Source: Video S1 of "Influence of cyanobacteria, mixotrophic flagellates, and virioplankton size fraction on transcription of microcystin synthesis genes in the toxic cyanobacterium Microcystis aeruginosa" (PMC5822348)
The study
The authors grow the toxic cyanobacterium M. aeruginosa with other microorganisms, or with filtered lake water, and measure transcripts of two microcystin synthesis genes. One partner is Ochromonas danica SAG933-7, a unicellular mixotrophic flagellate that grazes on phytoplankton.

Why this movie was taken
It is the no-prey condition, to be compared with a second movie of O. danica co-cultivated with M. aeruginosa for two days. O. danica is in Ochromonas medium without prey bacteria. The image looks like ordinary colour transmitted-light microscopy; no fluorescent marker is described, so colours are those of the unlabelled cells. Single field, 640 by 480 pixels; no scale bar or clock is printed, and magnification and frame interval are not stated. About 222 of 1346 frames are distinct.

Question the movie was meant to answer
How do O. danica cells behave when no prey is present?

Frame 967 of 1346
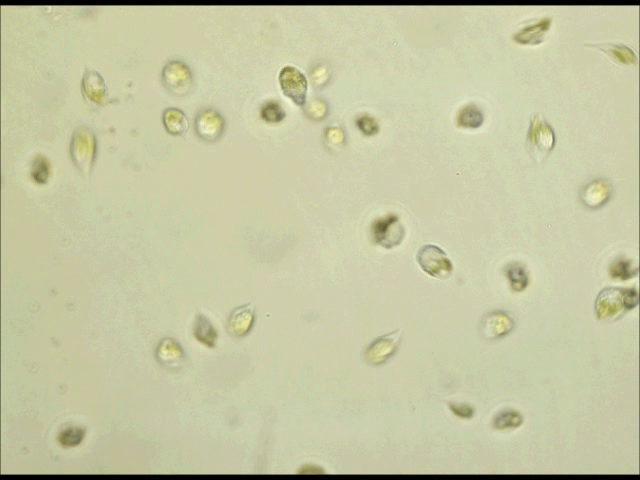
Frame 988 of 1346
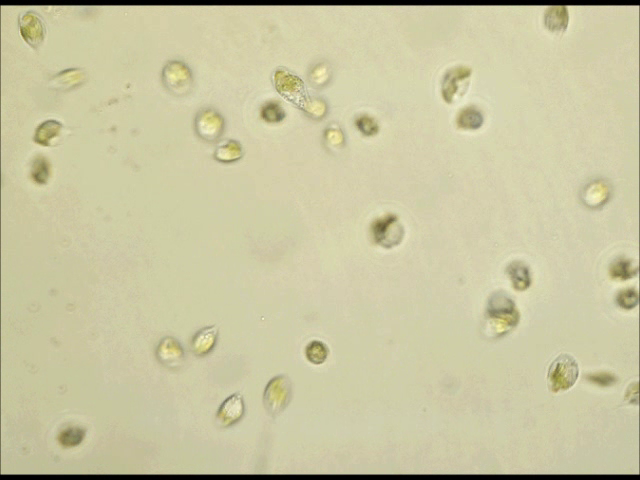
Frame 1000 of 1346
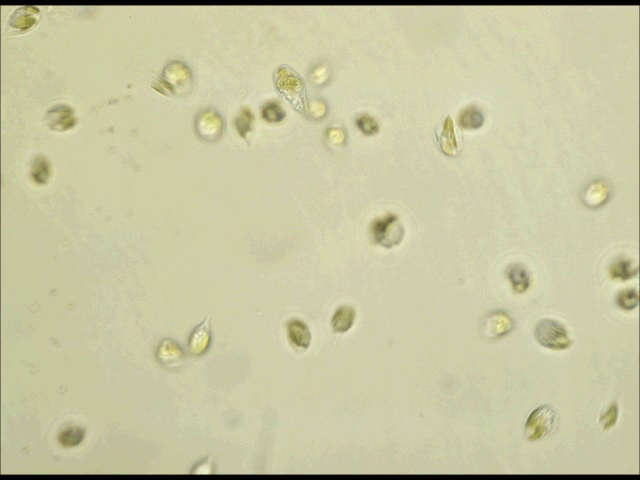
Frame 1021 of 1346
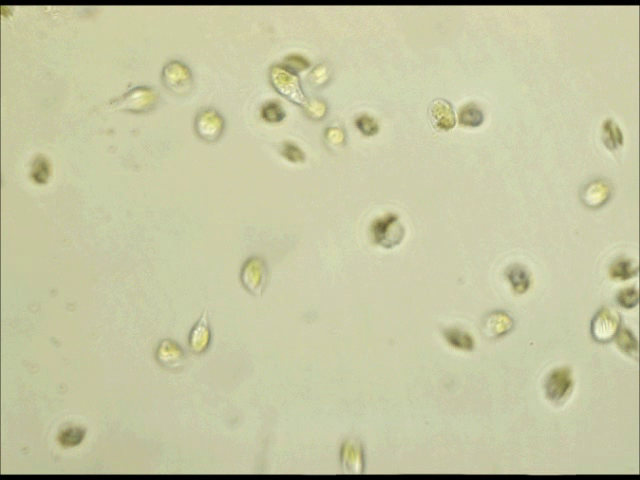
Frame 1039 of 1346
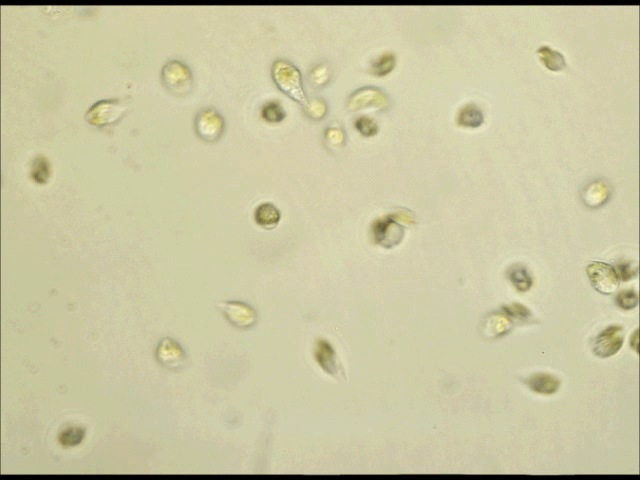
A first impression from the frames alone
A neck is drawn out, held for about 200 frames, then shortens as the body moves toward its own tail. Seen: the cell is compact and pear-shaped at 920-958, has a blunt tail at 967, a long clear granular neck by 988, and keeps that length to about 1188. By 1204 the body is shorter and displaced toward the tail end, overlapping the neighbour. Inference: a wall-less cell may be stretched between flagellar pull and a held tail, then retract when the pull stops, or a contractile posterior may shorten actively. The movement is opposite to the usual plastid-first travel. Tilt or release followed by drift could imitate it.

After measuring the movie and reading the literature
A tailed alga's apparent stretch, probably mostly tilt
One swimming alga that seemed to stretch from a stuck tail and spring back was not held by its tail during the stretched phase, and its lengthening and shortening can be explained by tilting, although a true shape change is not excluded.

Ochromonas danica is a naked single-celled alga with a yellow plastid toward one end and a clear, often pointed rear. In the prey-free movie, the first reader saw one cell draw out a neck, hold it for about 200 frames, then pull its body toward its tail, and suggested stretch from a held tail followed by recoil or contraction.

What cannot be tested comes first. There is one focal plane and no clock, and the thinnest tail and the flagella could not be measured. Tilt therefore cannot be separated from real deformation when the outline lengthens or shortens. Everything below concerns 1 cell in one episode.

The outline changes are real: about 44 pixels long at 907-961, 53 at 988-1192, and 43 at 1204. The neck is not newly made, however. The same tapered shape, about 52 pixels long, appears at 871-901 and returns at 1264-1282.

During the hold the tail is not fixed. In 27 distinct frames, 1027-1192, the front and the segmented tail end moved 17.5 and 17.8 pixels along the axis, slope 0.93 (0.84-1.01), with a length spread of 1.3 pixels. An artificial cell stretched from a pinned tip gave slope 0.04 and a spread of 5.3 pixels, so the test can detect a held tail.

The two transitions are less clear, and they go against a purely rigid cell. From 961 to 994 the front had almost no net movement while the tail end advanced 13.9 pixels. From 1186 to 1210 the front moved 31.3 pixels and the tail end 12.4. Tilting, or true extension and rounding, can give either result. The first transition is the reverse of a body pulled away from a held tail. In the second, both ends first moved toward the tail, with the tail spike visible beyond the neighbour at 1198, and shortening followed.

Tilt is favoured (about 0.65) because length follows brightness (r 0.85) and focus (r -0.68), width does not fall as length rises, and at 1210 the cell looks rounded, as if end-on, before its tail reappears. True plasticity remains possible (about 0.25), helped by a neck that looks slimmer at 1027-1186.

Sampled frames of the second movie show rounded attached cells and no such neck. The paper uses this movie only to show motility; its Figure S1 could not be displayed. Plastic, pear-shaped swimmers with trailing stalks are described in related chrysophytes. The held-neck recoil is not supported, and interest is low.

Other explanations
1. True plasticity: the rear extends at 961-994 and rounds up at 1198-1210, without a held tail. For: end movements in a check, slim neck; relatives described as plastic. Against: focus changes with length, the same 52-53 px length recurs, no width loss. About 0.25. Active contraction of the rear at 1198-1204 is a special case (about 0.05 of this).
2. Loose tether by an unresolved posterior thread. For: lingers locally, faint line near the tip at 1138-1165, adhesion by pointed rear known in relatives. Against: tail end travels 17.8 px during the hold. About 0.06.
3. Held tail, flagellar stretch, elastic recoil. Predicts a pinned tail with moving head. Against: slope 0.93 rather than 0.04 during the hold; in the extension it is the tail end that moves and the head that stays, the reverse of the prediction. Partly for: the head moves more than the tail end at 1186-1210. About 0.03.
4. Splice, repeat or drift artefact: repeats exist but the change spans many distinct frames; static cells drift under 1 px between epochs. About 0.01.

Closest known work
Nearest, PMC4238902 (opened, passages): Paraphysomonas swim pyriform with a trailing stalk, and P. uniformis is 'extremely plastic', round to oval and pyriform when swimming. Same: range of shapes and trailing posterior thread. Differs: colourless scaled genus, no time course. Left as new here: only a time course of projected length in one O. danica cell, whose cause is undecided.
PMC8577464 (opened, passages): Spumella adheres by a short pointed membrane or posterior surface; feeding behaviour said to match that recorded in Ochromonas (citing Boenigk and Arndt 2000). Differs: no length dynamics.
PMC12423646 (opened, passages): flagellates attach directly or by a stalk when feeding; general.
PMC12168102 (opened, passages): Poterioochromonas lorica stalk, a different structure.
PMC3008680 (opened, passages): O. danica; nothing on shape found. PMC9541266 (opened): no match.

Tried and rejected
First segmentation with one background leaked into static neighbours and was discarded. Second used several epoch backgrounds and excluded discs at two neighbours; some masks are notched at the neck, which limits area and fill ratio. Frames 1012, 1021, 1243 and 1249 merge with other objects; left out of the correlations (1012 and 1021 out of the hold median). A check failed on a column index and was rerun as a check. An earlier claim that the whole cell moves rigidly throughout was tested in the transitions and withdrawn. The thin tail was judged by eye. No scale or clock. Searches found no Ochromonas stretch-recoil report; weak evidence, since older work is mostly not in the open collection.

